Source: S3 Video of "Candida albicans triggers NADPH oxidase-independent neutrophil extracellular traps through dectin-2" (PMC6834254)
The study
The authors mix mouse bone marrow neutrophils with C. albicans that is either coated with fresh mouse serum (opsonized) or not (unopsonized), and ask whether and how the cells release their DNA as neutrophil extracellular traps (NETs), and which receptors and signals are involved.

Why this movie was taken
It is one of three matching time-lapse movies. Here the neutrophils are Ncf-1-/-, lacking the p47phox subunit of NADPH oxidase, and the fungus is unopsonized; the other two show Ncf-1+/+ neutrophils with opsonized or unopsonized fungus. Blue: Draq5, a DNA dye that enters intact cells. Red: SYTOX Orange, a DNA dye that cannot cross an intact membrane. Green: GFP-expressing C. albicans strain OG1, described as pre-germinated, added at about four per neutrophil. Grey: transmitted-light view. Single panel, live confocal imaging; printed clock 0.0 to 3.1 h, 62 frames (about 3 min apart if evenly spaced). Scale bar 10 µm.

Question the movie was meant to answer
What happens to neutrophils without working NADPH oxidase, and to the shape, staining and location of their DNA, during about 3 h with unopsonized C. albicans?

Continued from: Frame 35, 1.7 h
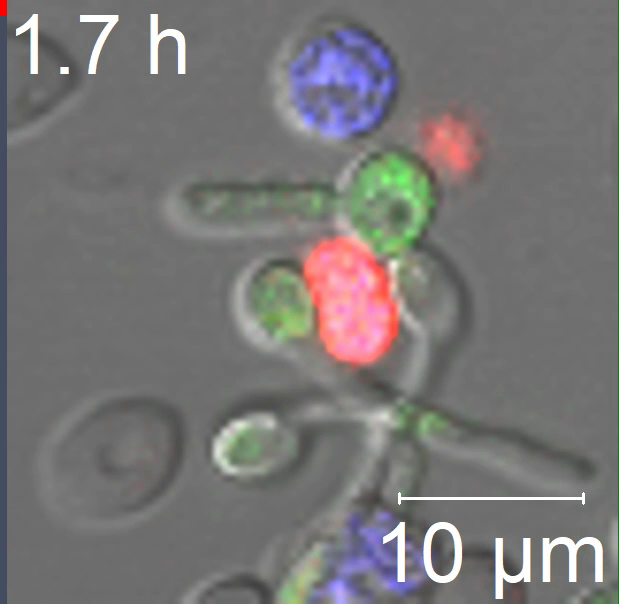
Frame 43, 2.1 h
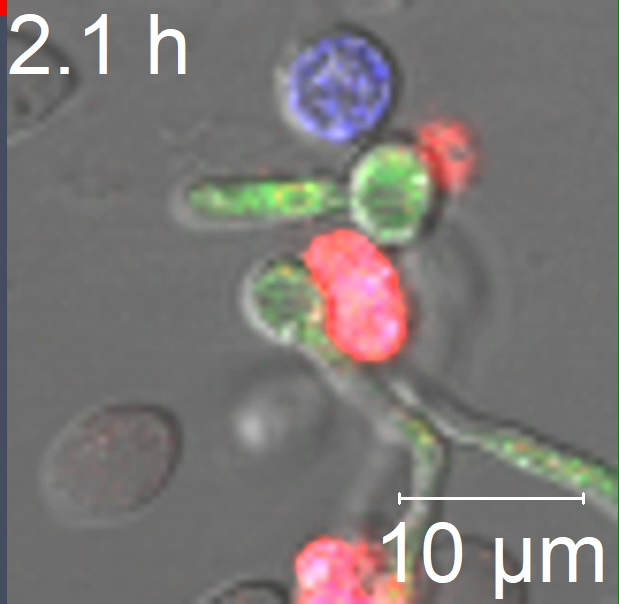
The lower neutrophil has now lysed too, repeating the fate of the first feeding cell but more gradually. Dye began to enter its Draq5-labelled nucleus at 1.8 h, only minutes after its interior turned coarse, and the SYTOX signal climbed over about 10 min, with a faint haze around the cell. The haze soon faded while the nucleus brightened, so it was probably dye binding cytoplasmic RNA or a little leaked material. The DNA has since drawn into bright, knobbly lobes rather than strands. Two *Candida*-engaged cells have therefore ruptured without their own oxidase, whereas the untouched compact cell still excludes SYTOX. That associates death with fungal contact, though whether filament strain, a fungal toxin or a cell program causes it remains open.

The first lysed nucleus is not static: it bent into a bean and grew about 0.6 µm longer over 0.4 h, its area rising by nearly a tenth. Chromatin is therefore probably loosening slowly inside a boundary that still holds.

*C. albicans* outlasts both cells: the crossing tube gained at least 1 µm, while the pair mother's tube remains stalled, its brighter GFP probably reflecting focus. The abutting yeast's filament now appears to bend into the lysed lower cell, so my latest assignment of the crossing tube to that yeast is doubtful.

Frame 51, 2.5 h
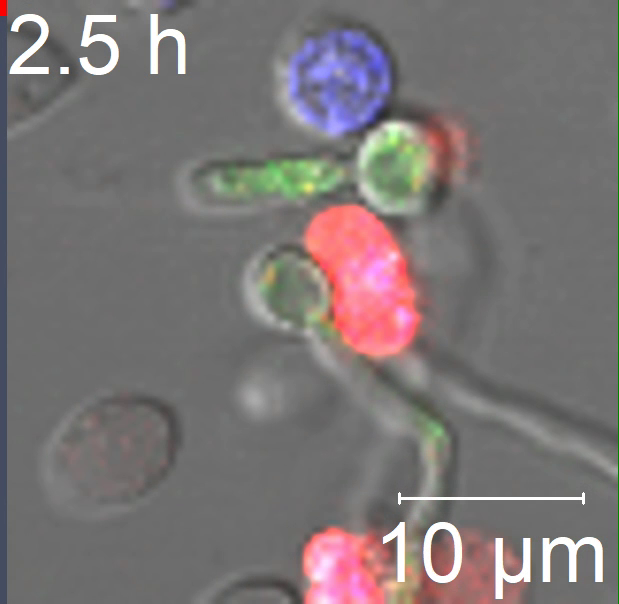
The first lysed neutrophil's chromatin is swelling faster but still holding together. Over about 0.4 h the SYTOX- and Draq5-positive bean lengthened steadily, by roughly 1.2 µm, and its area rose by about a fifth, roughly twice the previous pace. The boundary is probably giving way progressively. Histone or lamina digestion by granule proteases could cause this without oxidants, as could histone citrullination by PAD4, an enzyme that calcium entering a leaky cell would activate; both are guesses here. Its edge stays bounded and no strands reach the fungus, so this is still not a spread NET. The lower nucleus also remains compact.

Beside that lower nucleus, the pale disc became diffusely SYTOX-positive between 2.2 and 2.3 h. It shows no Draq5 and keeps its outline, so it is probably an erythrocyte or remnant turning leaky, or taking up leaked nucleic acid, rather than a NET.

*C. albicans* gives mixed signs. The crossing hypha lost its GFP and the abutting yeast's GFP thinned to a rim, fitting vacuolation, with focus contributing. In the stalled tube, GFP drew back by about 1 µm from the tip, unlike a growing hypha, which suggests injury or tilt. The untouched compact cell still excludes SYTOX.

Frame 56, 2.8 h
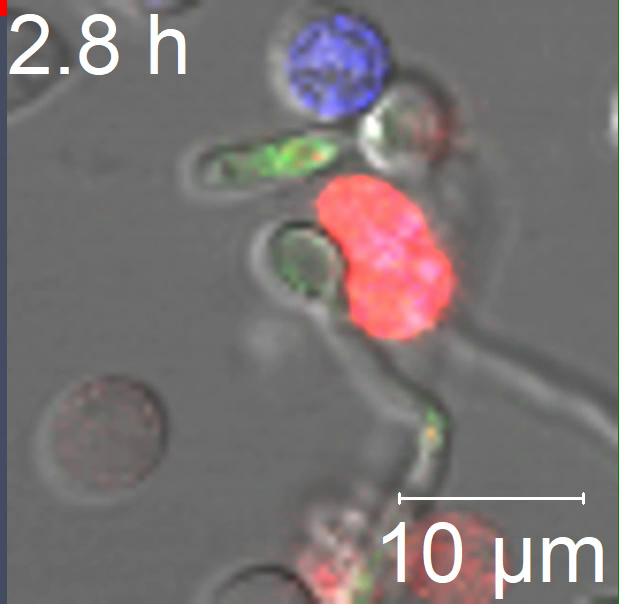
The first lysed neutrophil's chromatin keeps decondensing, now faster and mostly sideways. Over about 0.3 h its SYTOX-positive bean widened and lengthened by roughly 1 µm each and gained nearly a third in area, most clearly after 2.6 h. Draq5 faded slightly as the mass grew. Simple dilution of the DNA over a larger area could explain this, as could displacement by SYTOX, whose signal is too saturated to show its own dilution. This suits relaxation of a nucleus whose restraints are failing, possibly through granule proteases or histone citrullination, without its own oxidase. Its edge remains fairly sharp and no strands reach the fungus, so it is still no spread NET.

The lower neutrophil's bright lobes receded within about 10 min, leaving grainy, weakly SYTOX-positive material around the hypha. The nucleus may have slid out of the slice or its chromatin may have dispersed; with no strands visible, movement seems likelier.

The mother yeast of the stalled *C. albicans* tube lost most GFP within one or two frames as it blurred out of focus and SYTOX signal from the adjoining remnant overlapped it. Her tube kept its GFP, so this is probably tilt, and fungal death is unproven. The compact cell still excludes SYTOX.

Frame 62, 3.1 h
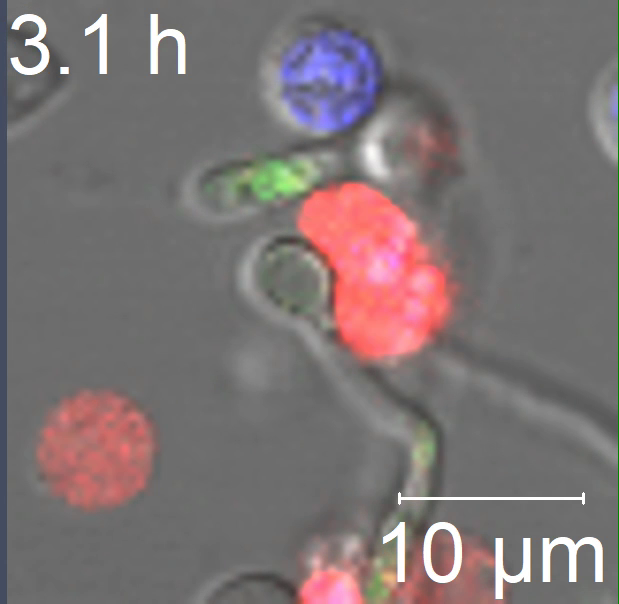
The first lysed neutrophil's chromatin is still loosening, but ends the movie as a swollen nucleus rather than a spread NET. It gained roughly another 0.5-1 µm in length, and its margin away from the abutting yeast became scalloped, with faint SYTOX specks just outside. This may be local fraying as the lamina or chromatin gives way, but no strands reach the fungus.

The lower nucleus was bright and compact again by 2.9 h, with SYTOX and Draq5 together, so it had left the slice rather than dispersed.

The isolated disc turned strongly SYTOX-positive within about 3 min at 3.0 h, losing its refractile rim. Without Draq5 or fungal contact, it is probably an erythrocyte that lysed, lost haemoglobin and bound dye nonspecifically.

*C. albicans* shows no clear further growth here; the stalled tube keeps its GFP away from the tip. The compact cell still excludes SYTOX. Without their own NADPH oxidase, two fungus-engaged neutrophils thus lysed and their nuclei lost normal structure, but their DNA stayed largely in place.

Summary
*Candida albicans* filaments while neutrophils capture it without serum opsonins or their own NADPH oxidase. At 0.0 h the recognizable neutrophils hold Draq5-labelled, SYTOX-excluding nuclei. Germ tubes lengthen from 0.2 h. At 0.6 h one neutrophil crawls to a joined fungal pair and spreads around it, so motility and uptake do not need its oxidase. By 0.7 h that cell has lysed and SYTOX floods its nucleus. The exposed nucleus passes from rings to lobes to a smooth bean by 0.9 h, holds at about 25 µm² until 1.3 h, swells slowly to 29 µm² at 2.1 h, then faster to 52 µm² at 3.1 h. The lower neutrophil, in contact with a filament from about 0.8 h, appears to envelop it at 1.6 h, turns coarse inside at 1.7 h and admits SYTOX from 1.8 h, but its nucleus stays lobed and compact. Another probable neutrophil hauls a hypha out of view between 1.2 and 1.6 h without clear lysis. The untouched compact cell excludes SYTOX throughout. The cause of lysis is not visible.

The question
Partly. Both neutrophils followed to the end became SYTOX-positive after contacting unopsonized fungus (0.7 and 1.8 h). The first nucleus lost its lobes (0.7-0.9 h), then roughly doubled in area, its margin fraying slightly; the second is cropped by the field edge. Membrane rupture and chromatin loosening therefore can occur without the cell's own oxidase. In the matching Ncf-1+/+ movie with unopsonized fungus, one neutrophil does much the same: it lysed at about 0.6-0.7 h while holding a fungal pair, and its nucleus swelled about 2.5-fold in a bounded mass by 3 h. With opsonized fungus, an Ncf-1+/+ nucleus instead spread into a diffuse cloud by 1.9 h. So the compact outcome seems to go with unopsonized fungus rather than with loss of the oxidase, though these are single cells and give no frequency. Whether the swollen mass counts as a NET depends on definition: this single plane could miss thin fibres and shows no NET proteins. In other work, human neutrophils lacking NADPH oxidase made normal amounts of NETs to opsonized *C. albicans* (PMC5496738).

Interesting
First, dye entry preceded nuclear rounding in the first neutrophil, within minutes of uptake; many NET pathways delobulate before the plasma membrane fails. The second cell's interior coarsened a few minutes before dye entry. This could be fungus-inflicted lysis. The order is fairly sure, the cause unknown. In other work, the hyphal toxin candidalysin makes compact, NET-like DNA structures through calcium and PAD4, partly without NADPH oxidase (PMC10626426). Imaging membrane and lamin reporters with candidalysin-deficient or yeast-locked fungus, and gasdermin D-deficient neutrophils, would test it.

Second, the exposed chromatin held for less than half an hour, then swelled at a rising pace for over 1.5 h. Restraints such as lamina may fail progressively through proteases or histone citrullination. Swelling is well supported; the mechanism is a guess. Z-stacks with elastase or PAD4 inhibition, plus citrullinated-histone staining, could distinguish these.

Third, the once-engulfed mother's germ tube grew at about 6 µm/h until about 1.2 h, then nearly stopped while a crossing hypha grew, and its GFP later withdrew from the tip. Oxidase-independent injury is possible but only weakly supported, since tilt and focus changed. Fungal viability dyes, 3D tracking and regrowth after removing neutrophils would test it.

